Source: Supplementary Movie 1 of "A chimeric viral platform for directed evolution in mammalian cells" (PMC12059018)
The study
The authors build a virus-based system for evolving proteins inside mammalian cells. One target is a nanobody that binds p53; versions of it fused to eGFP, without a nuclear localization signal, are tested as live biosensors of p53 after DNA damage by cisplatin.

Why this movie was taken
It is the control for the biosensor movies. Cultured mammalian cells (line not stated for this experiment; probably BHK-21 hamster cells) express turboGFP alone, not fused to a nanobody, and are treated with cisplatin. Green is turboGFP. Nuclei are labelled with mCherry; the legend calls this red, but it appears grey in this file. Single field, live imaging on an Opera Phenix Plus high-content system. The methods give about 11 min between images over 24 h; the file has 108 frames, with no clock or scale bar, and the time of cisplatin addition relative to the first frame is not stated.

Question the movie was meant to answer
Where in the cell is turboGFP during cisplatin treatment, and does its distribution between cytoplasm and nucleus change over time?

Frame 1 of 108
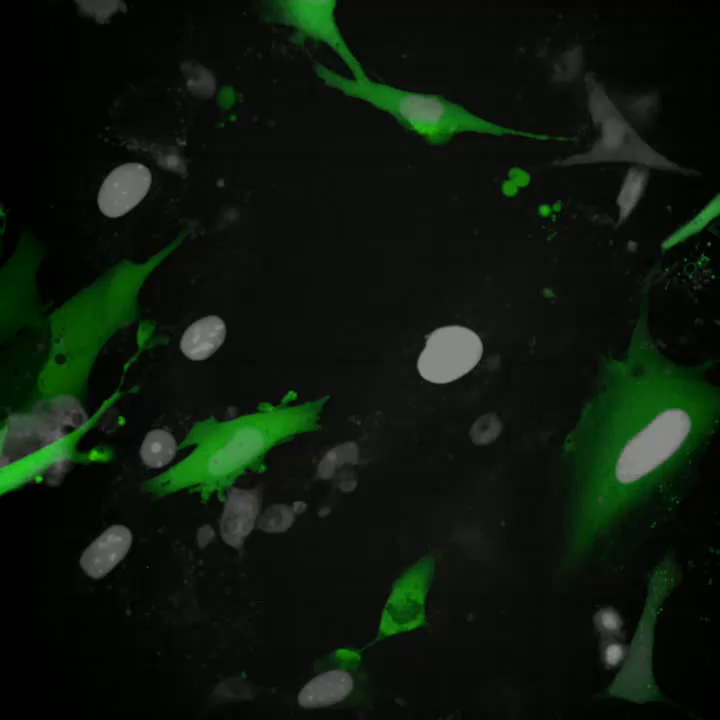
Cisplatin crosslinks DNA, and in cells with a working damage response the stalled replication and transcription activate kinases that stabilise p53, which then builds up mainly in the nucleus. A nanobody biosensor without its own localization signal should follow p53. These cells instead carry turboGFP alone, which has no known p53-binding partner domain, so they test whether damage, changing cell shape or dying is enough to shift the fluorescence. TurboGFP is a dimer of roughly 50 kDa, near the soft size limit of nuclear pores, so it probably enters nuclei slowly by diffusion.

At the start, expression varies widely: several mCherry-labelled nuclei have no visible turboGFP around them, while neighbouring cells are filled out to their thin processes, as expected for a soluble protein. In the spindle-shaped cell in the close-up, the nucleus carries turboGFP as well as mCherry, so the protein occupies both compartments there. One small, angular cell differs: a central oval holds only about two thirds of the turboGFP brightness around it. The oval has no clear mCherry, so it may be a nucleus that turboGFP has not fully entered, or a crowd of organelles. In the large, spread cell the strong mCherry signal masks any nuclear turboGFP.

Some cells already look stressed. The spindle-shaped cell bears bleb-like protrusions, and round turboGFP-filled bodies lie below the upper elongated cell, probably remnants of dying cells. With the time of cisplatin addition unknown, the drug cannot be assumed to be the cause.

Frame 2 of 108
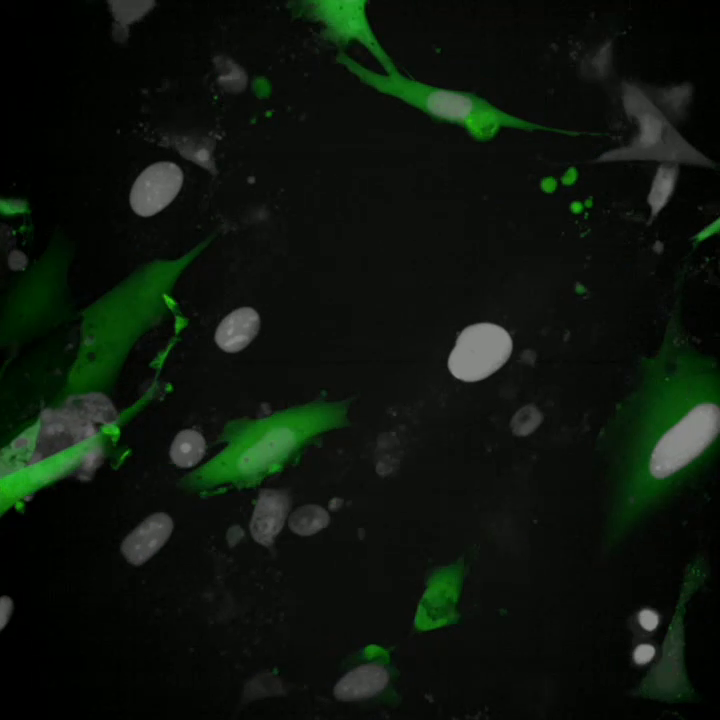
The cells are remodelling their edges within one imaging interval (about 11 min) while turboGFP stays in the same compartments. The spindle-shaped cell has lost the knobs on its upper side, and those below have flattened into a ruffled margin. The nearby cell's long process has replaced its end bulb with small irregular folds along its length. Changes this fast probably reflect actin and myosin reshaping the cortex.

The spindle-shaped cell stays spread and keeps its soluble turboGFP, so its membrane is probably intact; this weakens my earlier reading of its protrusions as stress. In the upper elongated cell, a bulge beside the nucleus has rounded up, perhaps a bleb. The loose turboGFP-filled bodies have rearranged among themselves, supporting detached remnants.

TurboGFP still fills the spindle-shaped cell's nucleus and cytoplasm, with no clear redistribution despite the shape change. The common displacement of all the cells is a field shift, not migration.

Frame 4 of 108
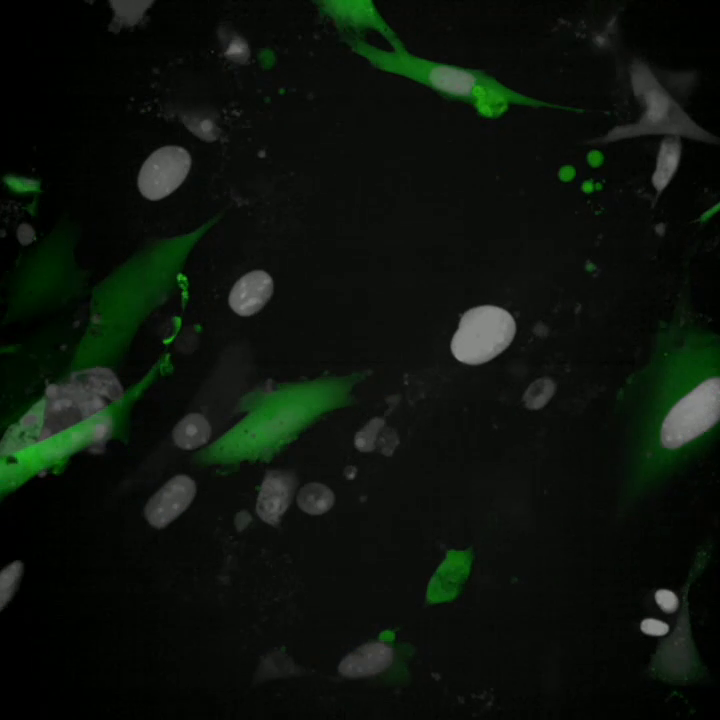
Two cells lose the barrier that holds mCherry in the nucleus. In the cell with one large, nucleolus-like spot, beside the spindle-shaped turboGFP cell, nuclear mCherry falls by nearly half within one imaging interval (about 11 min) while mCherry spreads through its previously invisible cell body; about 11 min later the body is fading and the nucleus is brighter again. This probably reflects a transient nuclear envelope rupture, with resealing and re-import. In other cells such interphase ruptures arise where the cytoskeleton compresses a weakened lamina, and are sealed by ESCRT proteins (PMC8657813). Leakage through a failing plasma membrane could also explain the fading body, but not the brighter nucleus.

The spindle-shaped cell follows: its nucleus fades from more than three times as bright in mCherry as the cytoplasm to less than twice, leaving only a faint outline. Rupture is likely here too; mitotic envelope breakdown is possible, but the cell has not rounded up. It keeps its turboGFP, which remains spread throughout, so losing the barrier causes no visible turboGFP redistribution.

The neighbouring long process thins into beads that are joined by fine threads or look separated, while its far tip stays in place. The process is probably draining its cytoplasm back toward the cell body along a thin tether.

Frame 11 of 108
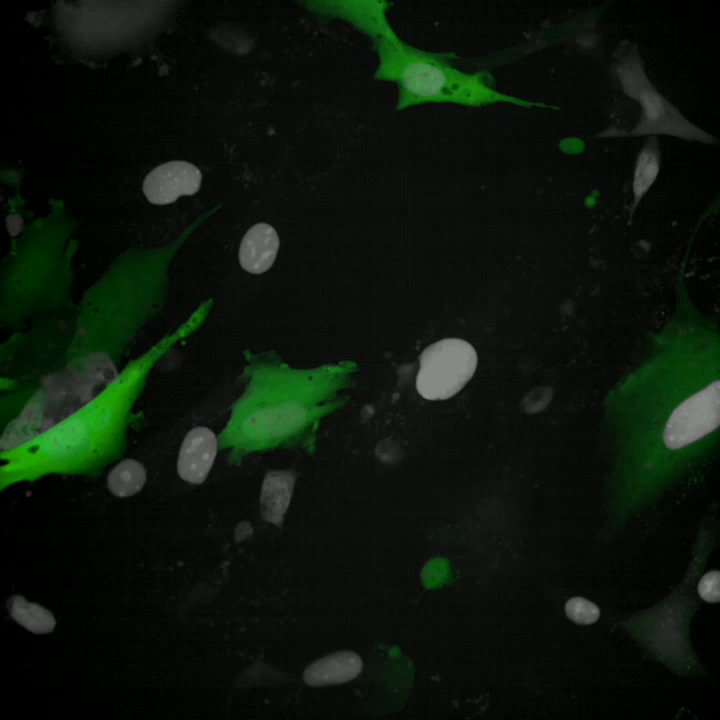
The cells repair and respread over about 75 min, which argues against a simple decline under the drug. In the spindle-shaped cell the mCherry nucleus becomes distinct again while the cell broadens into a ruffled polygon, fitting resealing of a ruptured envelope and re-import of mCherry; the single nucleus and lack of rounding weaken mitosis. TurboGFP still occupies nucleus and cytoplasm. The neighbour with the nucleolus-like spot nearly recovers, then leaks at least twice more within about 45 min, its cell body lighting up each time its nucleus dims. Adjacent nuclei stay steady, so this is probably repeated rupture and repair, not a focus change.

The neighbouring process rejoins its beads into one strand, then shortens and regrows thick and smooth. The upper elongated cell resorbs its bulge and keeps turboGFP-free, vacuole-like spaces, so that bulge was not a sign of death.

Two small, adjacent mCherry nuclei move apart and become rounder, probably daughters of a recent division.

The small, angular turboGFP cell rounds up, from either death or detachment, and its dim central oval evens out. TurboGFP may have entered a nucleus, or cytoplasm may now lie over and under the oval; without mCherry there, the movie cannot tell.

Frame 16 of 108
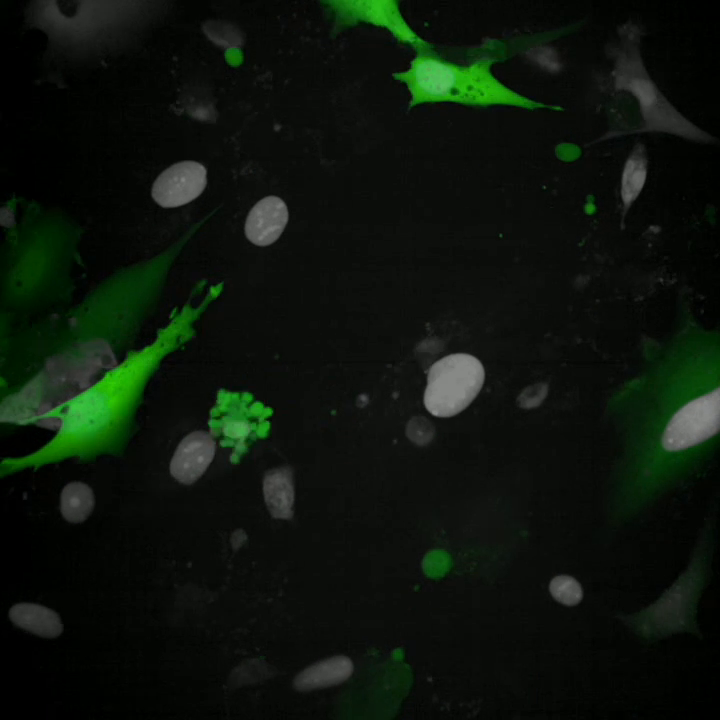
The ruffled, formerly spindle-shaped cell collapses into a cluster of blebs. For about 45 min it stays spread with a distinct nucleus and a restless margin, then within one imaging interval (about 11 min) it pulls in from all sides. In apoptosis, caspases activate ROCK1, and the resulting myosin contraction drives cytoplasm out through weak points in the cortex, which would explain this abruptness. A sudden loss of adhesion in a strongly contractile cell could look the same, so shape alone does not show that the cell is dying. Cisplatin damage is a plausible trigger, but this movie does not establish the cause. The blebs remain full of turboGFP, which argues against early membrane lysis, while mCherry is confined to a much smaller central patch, consistent with nuclear shrinkage or crumpling.

TurboGFP shows no clear nuclear shift before the collapse; afterwards, overlapping blebs make its compartments hard to separate. The neighbouring cell keeps folding and re-extending its process and retains turboGFP in nucleus and cytoplasm, so the collapse is not synchronous.

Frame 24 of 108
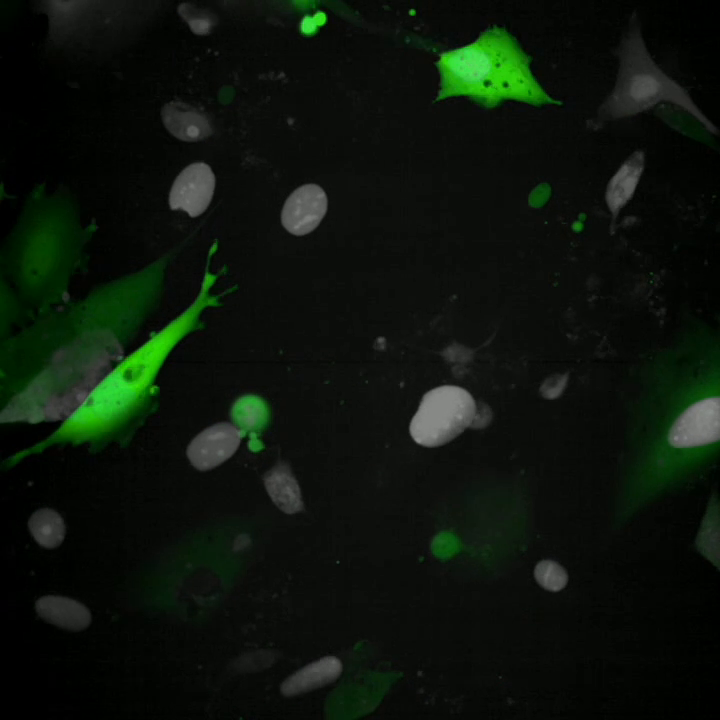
The collapsed cell stops blebbing and becomes a smooth sphere. For about 45 min its cluster stays tight and restless, then the blebs become fewer and larger, and by about 30 min later one smooth sphere dominates, with a few small bodies attached. Blebs may be fusing as the actomyosin cortex fails, a step toward secondary necrosis, or be drawn back as the cortex is rebuilt in a living, rounded cell. The sphere still holds turboGFP, so its membrane has not visibly released proteins of that size. Its mCherry is spread diffusely through it, so nuclear confinement seems lost for now.

The neighbouring cell remains spread and extends fine, branching tips. A turboGFP-excluding space enlarges in its cytoplasm, then becomes smaller and more divided, as a fluid-filled vacuole or macropinosome might. TurboGFP stays in both its nucleus and cytoplasm.

The bright arm meeting the upper elongated cell collapses into round bodies, perhaps a second cell of the same kind, while the upper cell widens into a polygon. Elsewhere, faint turboGFP emerges in a previously dark, broad cell, probably newly accumulating protein; its dark oval lacks clear mCherry, so nuclear exclusion cannot be inferred.

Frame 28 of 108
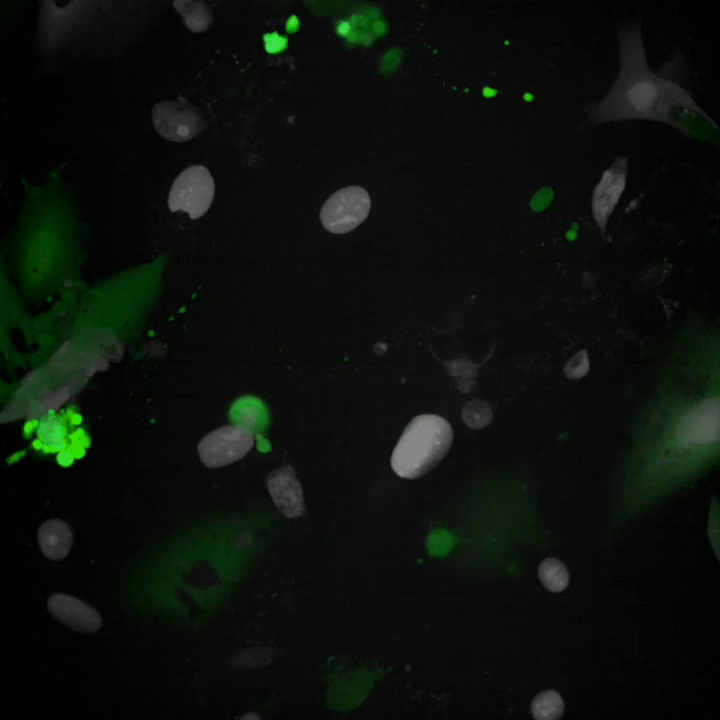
Two more strong turboGFP expressers collapse, each by the same abrupt contraction and blebbing as the first; apoptosis would explain this, but so would contraction after losing adhesion. The upper polygonal cell goes first, collapsing within one interval (about 11 min). Its bleb cluster then shifts away from the beads left along its former process and dims while those beads stay bright, suggesting that it is lifting out of focus, though protein leakage is possible.

The branched neighbour stays spread for about 30 min while its turboGFP-free vacuole enlarges, then collapses in the next interval, leaving droplets where its process was anchored. The swelling may reflect failing fluid or membrane control, but need not have caused the collapse. TurboGFP remains in nucleus and cytoplasm until then, so no visible nuclear shift precedes it.

The faint, broad cell keeps gaining turboGFP. Because the brightest cells collapsed, expression load could contribute alongside cisplatin. In the large spread cell, the intense nuclear mCherry falls sharply in the last interval as cytoplasmic mCherry rises about fourfold, probably another envelope rupture. TurboGFP still fills the cell.

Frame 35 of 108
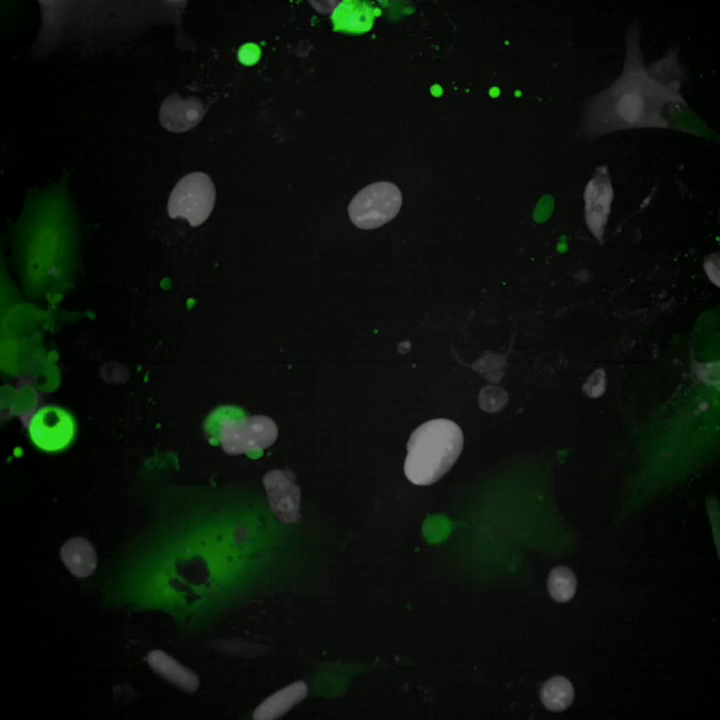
Another turboGFP cell collapses, and its blebbing neighbour becomes a sphere. The pointed, moderately bright cell is spread at first, then within about 20 min becomes a cluster of large, dim blebs. Its modest turboGFP weakens my suggestion that high expression drives collapse. The neighbour keeps its crown of blebs for at least another 30 min, then within about 30 min becomes a smooth sphere with one turboGFP-free vacuole. As in the first collapse, this could be ballooning after the cortex fails or bleb retraction by a living cell; either way the membrane still retains turboGFP. The upper bleb cluster is bright again, so its earlier dimming was probably defocus rather than leakage.

The large spread cell clears mCherry from its cytoplasm within about 30 min while its nucleus regains a sharp edge, as expected if the envelope reseals and import resumes.

Survivors remain active: a turboGFP-negative cell migrates, its nucleus becoming rod-shaped, and both faint, broad cells accumulate turboGFP. In the brighter one, the scalloped, subdivided turboGFP-free space looks more like vacuoles than a nucleus, so it is not evidence of nuclear exclusion. TurboGFP shows no clear redistribution into or out of nuclei.

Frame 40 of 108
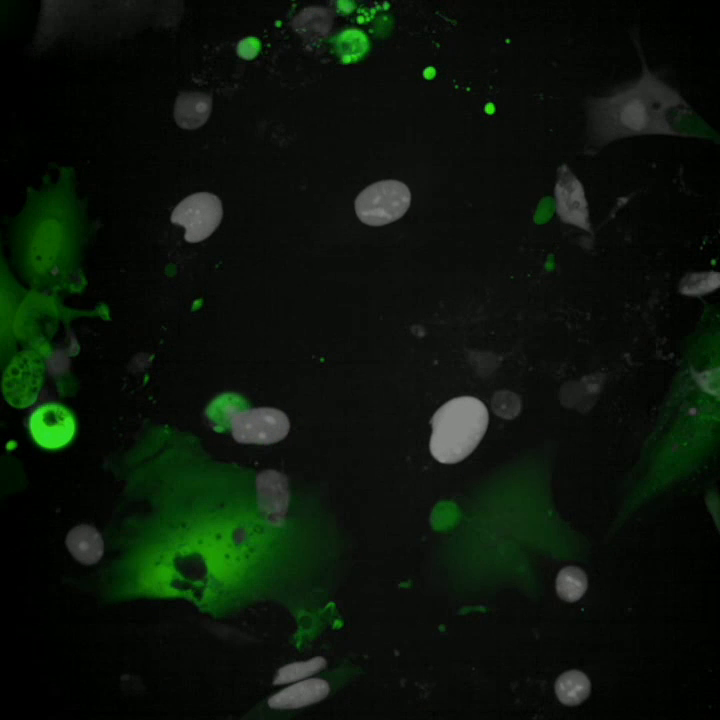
The broad, turboGFP-accumulating cell is spreading vigorously, so prolonged culture with the drug has not stopped its motility. A thin lamella pushes toward the nearby rounded turboGFP cell over about 30 min: its ruffled rim first looks like an isolated patch, then turboGFP fills the sheet behind it. A second ruffling protrusion emerges at the opposite margin, with a brief ring that could be a macropinocytic cup. Actin polymerization probably drives both, and fluid uptake could help feed the cell's persistent vacuoles, though neither is shown directly. A turboGFP-negative cell also migrates until its elongated nucleus lies beside another.

The collapsed cells follow separate courses: one body in the left-hand cluster becomes foamy with turboGFP-free vacuoles, while the adjacent sphere still retains turboGFP. One small mCherry nucleus becomes larger, dimmer and blurred, from envelope failure or defocus.

In the polygonal cell above that cluster, turboGFP is roughly 1.5 times brighter over a central oval than in the nearby cytoplasm. The oval shows no clear mCherry, so calling it the nucleus rests on its shape. It was already brighter, and thickness may contribute. No new nuclear shift is evident.

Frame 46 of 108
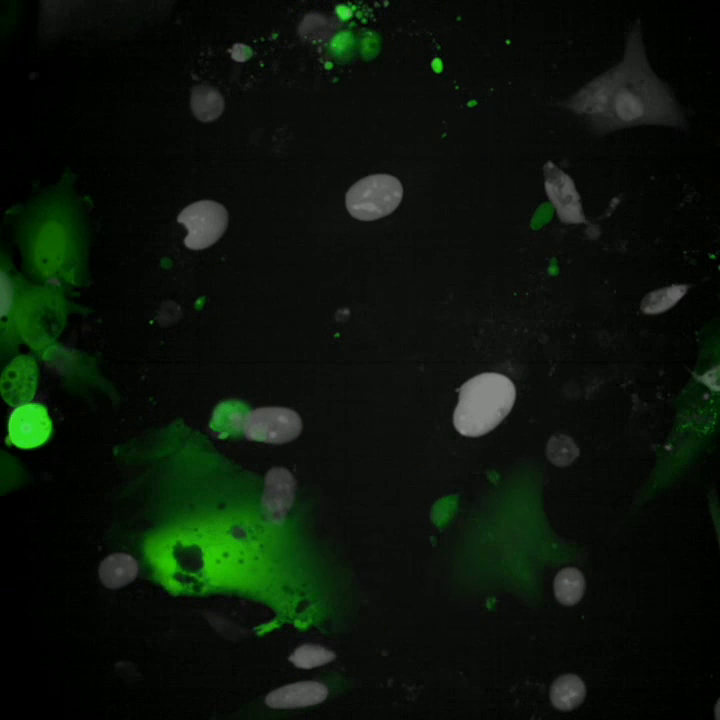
The broad turboGFP cell turns its spreading into directional movement, while one round body loses its soluble protein. Over about 65 min the broad cell thickens its ruffling protrusion into an arm with forked tips and draws in the margin on the far side, as in ordinary actin-driven migration with rear contraction. New turboGFP-free spaces appear in the arm behind the ruffles. This supports macropinocytic uptake, though membrane folds could look similar; the older vacuoles near the cell centre persist.

A small, round turboGFP body in the upper group fades steadily over the same 65 min and shrinks by about a third. Its remaining turboGFP is a crescent on one side, while its mCherry becomes brighter and more compact. Because the mCherry does not fade too, membrane permeabilization in secondary necrosis, with mCherry held in condensed nuclear material, is more likely than defocus. The large sphere beside the left-hand cells remains bright, but its vacuole is suddenly replaced by a notch at the edge, which then disappears; the vacuole may have opened outward, or the sphere may have rolled.

The polygonal cell keeps its modest nuclear brightness, with no new turboGFP shift.

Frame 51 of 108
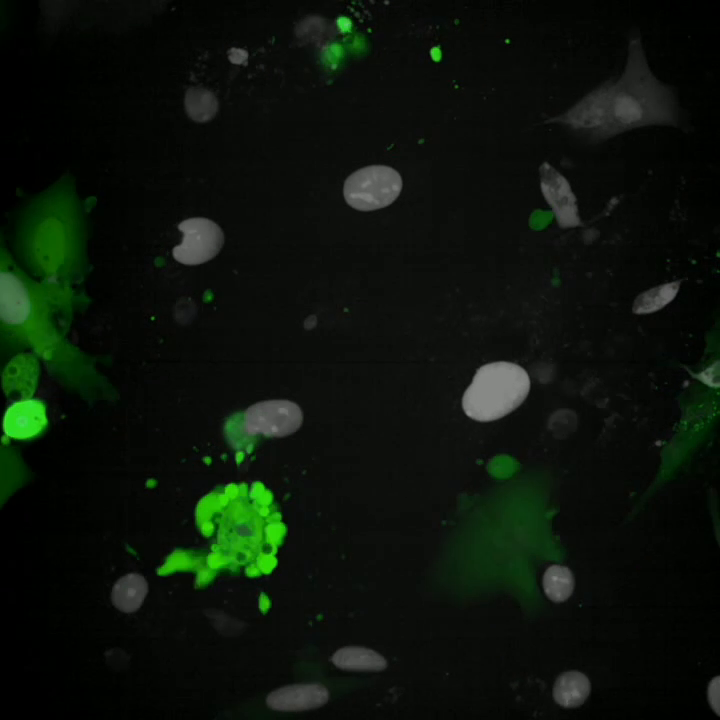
The broad, migrating cell collapses as abruptly as the earlier ones, so its vigorous motility was no sign that it was safe. For about 45 min it stays spread, still ruffling at its leading arm and keeping its large turboGFP-free vacuoles. In the last image before collapse, the bright ruffles flatten and the opposite margin becomes finely scalloped, perhaps early cortical blebbing. Within the next interval (about 11 min) it contracts into a ring of blebs and leaves turboGFP-filled fragments where its edges were attached. Caspase-driven apoptosis or a contractile loss of adhesion could both do this.

TurboGFP fills the blebs but is weaker in the centre, as if contraction squeezed soluble cytoplasm outward around the nucleus and organelles. The elongated mCherry nucleus over its thin margin disappears from there at the same moment, so it may be this cell's own nucleus pulled inward, or that of an attached neighbour.

On the left, a surviving cell extends a broad arm, and the polygonal cell's nuclear turboGFP is unchanged. No nuclear shift preceded this collapse.

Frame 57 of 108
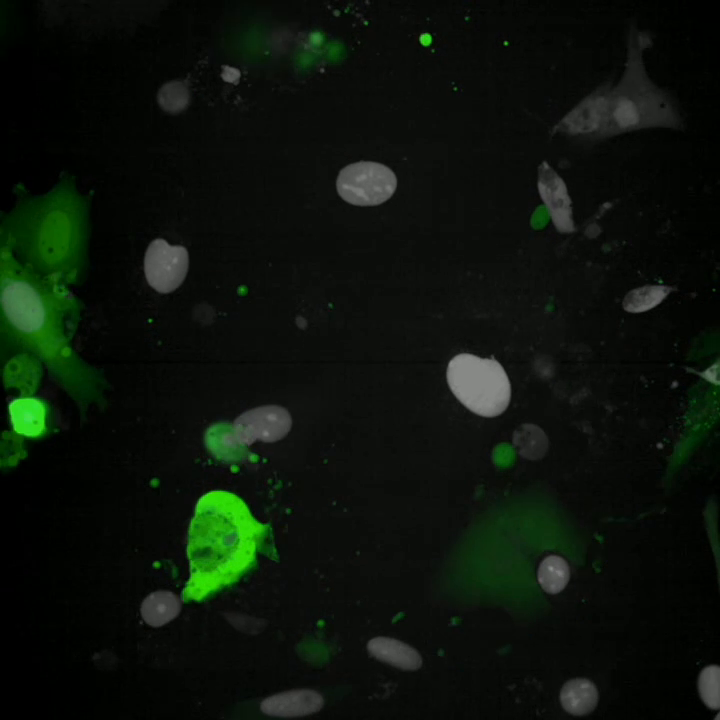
The broad turboGFP cell reverses its collapse. Within about 11 min its many blebs become fewer, larger lobes, and by about 22 min these have been drawn back into one smooth body. It then stays compact but re-anchored, and later pushes a small ruffled sheet from one margin. Ordinary bleb retraction, with actin rebuilding the cortex beneath the membrane, would explain this. The collapse may have been a non-apoptotic contraction after losing adhesion, or recovery from early apoptotic signalling, which is known in other cells when the toxin is removed (anastasis, PMC5655817). Blebbing alone therefore cannot prove death here.

Its turboGFP remains bright. A dimmer central oval, probably the nucleus, holds less than the cytoplasm, though thickness and turboGFP-free patches complicate that comparison.

At the left edge, another turboGFP cell becomes a bleb cluster, fate unknown. Meanwhile the notched nucleus migrates and turns about a quarter-turn, and the very bright nucleus rotates similarly, probably driven by cytoskeletal forces. The polygonal cell's modest nuclear turboGFP is unchanged.

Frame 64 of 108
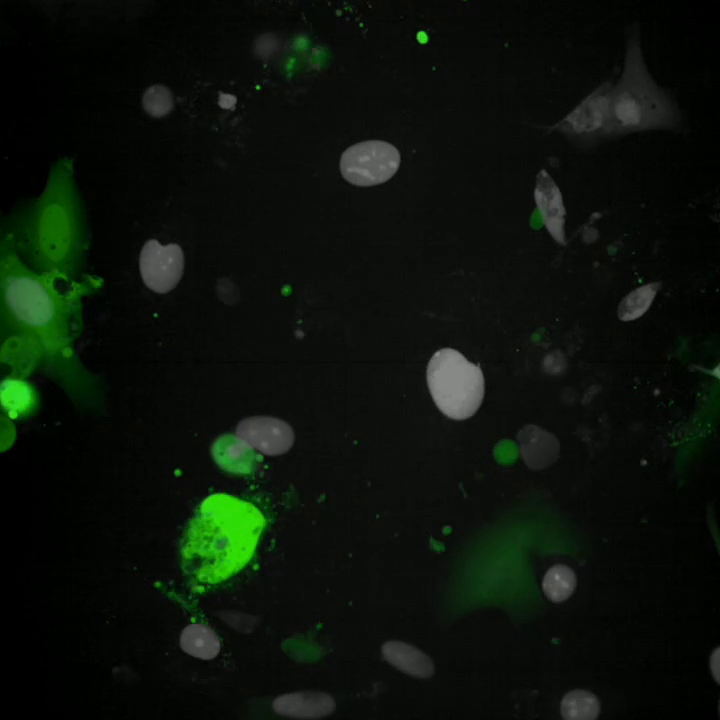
The broad turboGFP cell loses its remaining spread footholds and contracts again, so its recovery was only partial. It first withdraws the small ruffled sheet, then over roughly 45 min pulls in the foot beside the neighbouring nucleus. A beaded turboGFP trail stays between them as that nucleus moves away. This probably reflects actomyosin pulling against failing adhesions and leaving membrane tethers. Unlike the earlier collapse, it is gradual. A faint, speckled patch on the opposite side could be a thin lamella or footprint left behind.

Its dim central oval breaks up into a foamy area of turboGFP-free spaces reaching the margin, suggesting vacuoles; this weakens my reading of the oval as a nucleus with less turboGFP. The cell stays bright, so large-scale protein leakage is not evident.

At the left, survivors stay active: the polygonal cell narrows into a tall process, and a ring-like fold, perhaps a macropinocytic cup, forms where it meets its neighbour. Its modest nuclear turboGFP brightness persists, with no new shift.

